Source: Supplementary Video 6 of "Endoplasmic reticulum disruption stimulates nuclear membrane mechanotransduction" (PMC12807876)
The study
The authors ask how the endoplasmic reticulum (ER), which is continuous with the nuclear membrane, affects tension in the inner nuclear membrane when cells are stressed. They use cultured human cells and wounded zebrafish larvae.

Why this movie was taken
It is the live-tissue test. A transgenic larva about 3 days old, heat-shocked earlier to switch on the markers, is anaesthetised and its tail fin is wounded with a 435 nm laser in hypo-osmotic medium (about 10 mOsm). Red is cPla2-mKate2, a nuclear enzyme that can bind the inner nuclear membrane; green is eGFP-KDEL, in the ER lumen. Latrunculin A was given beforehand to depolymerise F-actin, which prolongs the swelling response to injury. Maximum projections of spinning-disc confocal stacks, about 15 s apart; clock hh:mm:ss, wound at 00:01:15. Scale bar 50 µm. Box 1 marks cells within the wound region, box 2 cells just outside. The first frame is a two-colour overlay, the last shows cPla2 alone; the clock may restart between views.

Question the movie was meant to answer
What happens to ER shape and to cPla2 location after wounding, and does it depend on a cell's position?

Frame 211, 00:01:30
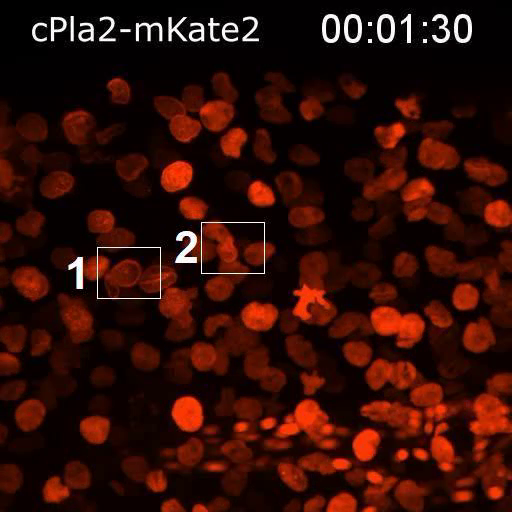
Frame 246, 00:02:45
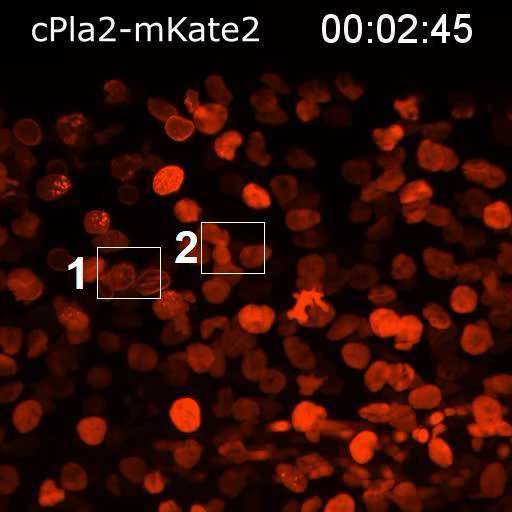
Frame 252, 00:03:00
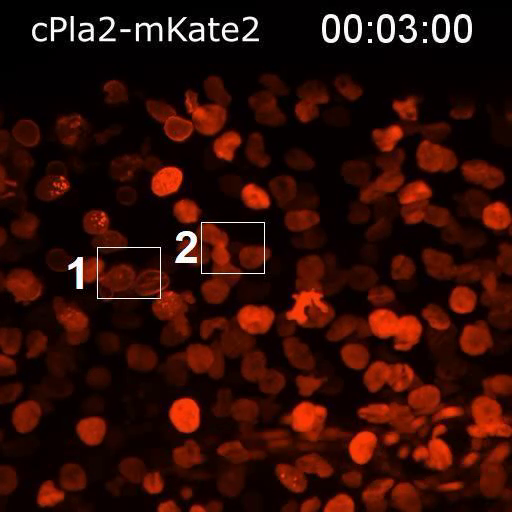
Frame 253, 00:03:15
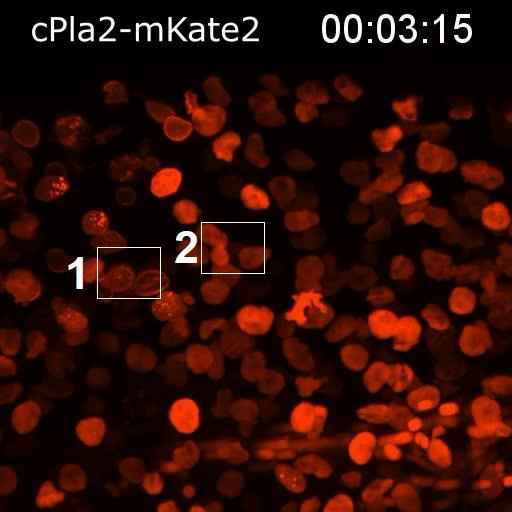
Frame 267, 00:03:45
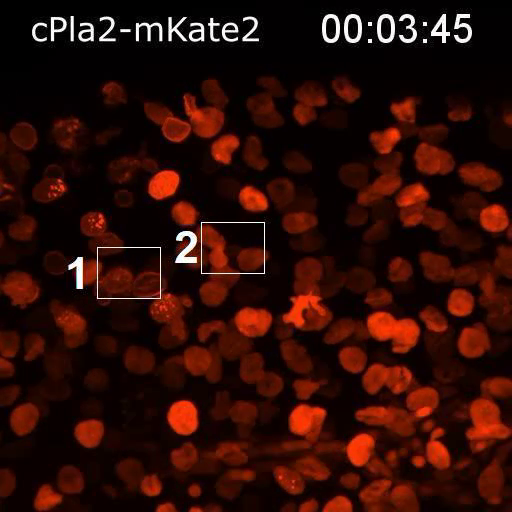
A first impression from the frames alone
Box 2 nucleus binds cPla2 briefly, releases it, but does not return to its old shape. Frames: before wounding cPla2 fills a compact bright body with a narrow waist. At 01:15 it becomes a ring with a dim centre, at least as clear as the rim in box 1. By 01:30-01:45 it is mostly diffuse again, but the labelled body is longer and more continuous and stays so to 03:45. KDEL here never breaks into dispersed beads. Inference: binding needs neither ER breakup nor lasting deformation, and the signal that ends binding is not simply a return to the starting shape. Folds may have opened and relieved tension, or a calcium pulse may have ended while the shape stayed altered. This within-cell dissociation bears directly on the ER-reserve idea.

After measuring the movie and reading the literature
Box 2 nucleus binds cPla2 briefly, as published
In one nucleus just outside a zebrafish fin wound, the enzyme cPla2 moves to the nuclear rim in a single 15-second image and then lets go while the ER stays intact, which is the paper's own example cell; its outline does stay somewhat different afterwards, but the image cannot show whether the nucleus itself changed shape.

First, what could not be tested: single z planes, calcium, membrane tension and a second fish. Everything about box 2 rests on one nucleus, and its ring on one acquired image.

When a larval fin is wounded in dilute medium, nearby cells swell, and cPla2 can move from the nuclear interior to the inner nuclear membrane. In box 2 this happens and reverses. The rim/centre ratio goes from about 0.9 to 1.35 at 01:15 and 1.01 at 01:30; the lower neighbour stays near 1. Drift into that image is about 0.3 px, so motion is an unlikely cause. The ER does not break up: spots stay near 12 through the release, while they nearly triple in box 1. A clear ring is uncommon here: 1 of 13 separable nuclei showed an up-and-back change, and weakly.

The reader also said that the nucleus does not return to its old shape. This is partly borne out. Outline overlap with 01:00 falls from 0.91 shortly before wounding to 0.76-0.82 afterwards and then stays stable. Two neighbours score 0.80-0.88, so much of the loss is shared. 'Longer' is not supported at a fixed brightness level: the body is 28-29 px before and 24-28 px after, and its waist is preserved. Brightness falls about 26%, against 5-8% in seven other wound-side nuclei. Simulated dimming alone reproduces the apparent widening of the waist, but not the narrower body or the downward shift of its widest point. A real lasting deformation therefore remains possible, at about one in four.

Was release a return towards starting size? For the tissue, largely: 8 of 10 separable nuclei nearer the wound enlarged by more than 4% at 01:15, against 2 of 10 further away, and the group was back by 01:30. The box 2 nucleus could not be measured this way, and a wounding-time displacement is not excluded. Against a simple size rule, U2OS nuclei return to starting area while some binding remains, though there the ER is broken. Tension, calcium and lipid flow are inferred only.

The source paper shows this nucleus as position 2 of Fig. 4a and reports the reversible, intact-ER response in four of five fish. Its preprint already says ER break-up is unlikely to be a prerequisite. What is left is a persistent outline and brightness change in one nucleus among touching neighbours. That is a lead for z-resolved imaging, not a result.

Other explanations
1. Ring is a focus, motion or overlap artefact (about 0.08). For: one image, maximum projection, touching nuclei. Against: drift into that image is about 0.3 px; the neighbour's rim index is unchanged; the paper's sharper inset shows the same ring.

2. Real lasting deformation of this nucleus, such as opened folds (about 0.25). For: persistent outline change, IoU 0.76-0.82, stable afterwards. Against: neighbours also lose overlap (0.80-0.88), and nuclei in the cluster move relative to each other.

3. Contrast and neighbour sliding explain the outline change (about 0.65). For: dimming the pre-wound nucleus in a simulation, shape fixed, widened the scaled-level waist from 7-8 to 10-12 px, matching the real 11 px; fixed-level length did not grow. Against: the simulation does not reproduce the shift of the widest point down the body or the fixed-level narrowing (18 to 14-15 px).

4. A calcium pulse ended while tension or shape stayed altered (about 0.2 as a contributor; overlaps with 2). Not testable here.

5. The dimming itself may be dilution, thinning in z or loss of cPla2 from the nucleus; a projection cannot separate these.

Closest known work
Nearest: PMC12807876 (source, opened in passages): same nucleus, same transient binding with intact ER. Left as new: only the outline and dimming from 01:30 to 03:45, in one nucleus.
PMC11661296 (preprint, opened in passages): same position 1/2 contrast; says ER vesiculation is unlikely to be a prerequisite for cPla2 binding and lists volume decrease, calcium decline and lipid flow as reasons for reversal. No persistent shape in the passages read.
PMC12916771 (opened in passages): cPla2 pulse of about 10 s in perivascular macrophages after zebrafish wounding; other cell type, no ER comparison in the passages read.
PMC11661168 and PMC7721437: seen in search, not opened.

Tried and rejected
My first draft called the shape claim mostly a dimming effect; the outline-overlap test went against that and the claim was narrowed. Thresholds of 170-190 fail after wounding because the nucleus dims. Axis lengths at 75-85% of peak grow from 15-21 to 24-40 px from 01:45 on, in favour of the reader; at 75% the level falls to or below the touching neighbours, so they merge, and at 85% it means that brightness is now even along the chain, so I do not read it as true length. First KDEL windows were contaminated or misplaced and replaced. The fixed-centre box 1 rim ratio is at or below baseline at 01:15 (0.81-0.86) and depends on the chosen centre afterwards, so it is a poor positive control for the ring measure; a better one is U2OS, where a similar measure rises from 0.9 to 1.64. The right neighbour's ratio is unstable before wounding. First U2OS segmentation flooded background and was redone. Bleaching is about 2-3%, too little to explain the dimming; body pixels checked are mostly below 255.

